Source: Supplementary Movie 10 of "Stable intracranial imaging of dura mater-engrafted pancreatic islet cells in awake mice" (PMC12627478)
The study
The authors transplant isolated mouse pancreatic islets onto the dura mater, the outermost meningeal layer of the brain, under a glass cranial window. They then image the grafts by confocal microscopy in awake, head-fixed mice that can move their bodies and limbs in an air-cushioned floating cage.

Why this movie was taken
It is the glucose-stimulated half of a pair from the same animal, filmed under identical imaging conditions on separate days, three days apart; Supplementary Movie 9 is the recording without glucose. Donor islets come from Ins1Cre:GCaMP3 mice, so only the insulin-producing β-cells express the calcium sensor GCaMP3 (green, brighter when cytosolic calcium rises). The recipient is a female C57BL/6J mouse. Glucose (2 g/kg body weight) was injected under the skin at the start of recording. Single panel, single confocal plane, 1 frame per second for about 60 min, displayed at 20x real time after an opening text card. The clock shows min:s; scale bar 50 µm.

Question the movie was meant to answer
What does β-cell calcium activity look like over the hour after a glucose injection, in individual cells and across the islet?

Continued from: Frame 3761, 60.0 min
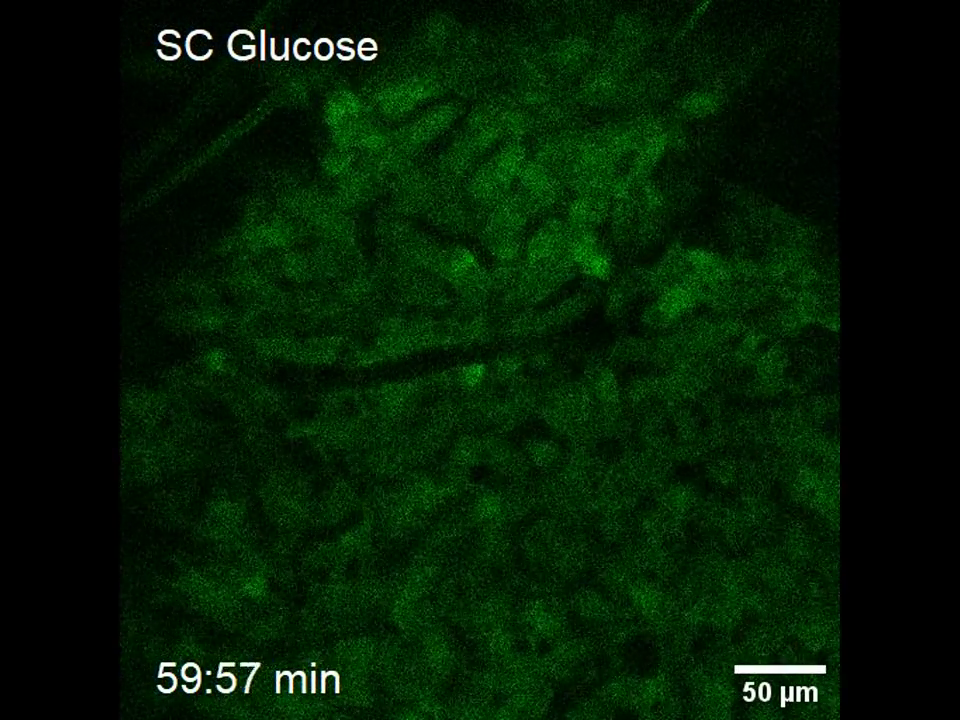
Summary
The β-cells of this dural graft behave as an oscillating, electrically coupled network. Probably, metabolic ATP repeatedly closes KATP channels, calcium enters, and repolarisation ends each burst, with connexin 36 spreading the changes; none of these steps was measured. GCaMP3 was already high at 0:27 and fell at about 1:14. Twenty-two active phases follow in the hour, most about three minutes apart and lasting 70–120 s. Two were aborted, at 31:13 (about 17 s) and 49:48 (about 30 s), each followed by a full burst within a minute. The outer margin also made brief local false starts at 8:44, 40:56, 46:35 and 53:32. Tissue displacement stayed near or below 1 µm at these events, so they are not focus losses. The network was still firing at 59:57.

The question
The movie describes activity clearly at network level and partly for individual cells. Most β-cells alternate between high calcium (10:36, 26:35) and low (1:30–2:26, 20:38–21:27) for the whole hour, with regional lags and no sustained plateau. One β-cell across the channel repeatedly fires among quiet neighbours, often just before a burst (5:14, 12:00, 25:11, 34:52), and a second often fires out of phase. Active phases lengthened from about 70 s to 90–110 s from the third burst onward, when subcutaneous glucose should be arriving. In Movie 9, without glucose, the same graft also pulses, but with active phases of about 47 s every two minutes; calcium is high about 40% of the time there and about 50% here. Longer bursts fit glucose keeping KATP channels shut. However, the first bursts here, before much absorption, were already longer than usual in Movie 9, so part of the difference may be day-to-day state. One pair cannot separate these, and blood glucose was not shown.

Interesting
First, bursts usually start along the outer margin, most of the far side following by 0–15 s and a far-edge cluster by about 20 s. The channel is no sharp boundary: margin-side cells beside it are also late. At 9:10, 21:54 and 32:07 the far side was slightly ahead, and in Movie 9 the margin did not lead, so this is probably a changeable excitable region, not a fixed pacemaker. Phase maps in three dimensions and connexin 36-deficient grafts would test this.

Second, strong oscillation was present within the first minute and without injected glucose. The awake mouse's starting glucose may already exceed the β-cell threshold; handling stress could also raise it. The pulsing is certain, the explanation is a guess. Continuous glucose sensing, with fasted and fed mice and saline injection, would separate these.

Third, burst amplitude declines over the hour, from about 2.4-fold to 2.1-fold above the trough, and by a similar proportion in Movie 9. It is therefore unlikely to be a glucose effect; bleaching, or slow focus drift, is at least as likely: here fibre-like structures beyond the margin grow steadily clearer. A calcium-insensitive β-cell reference would decide.

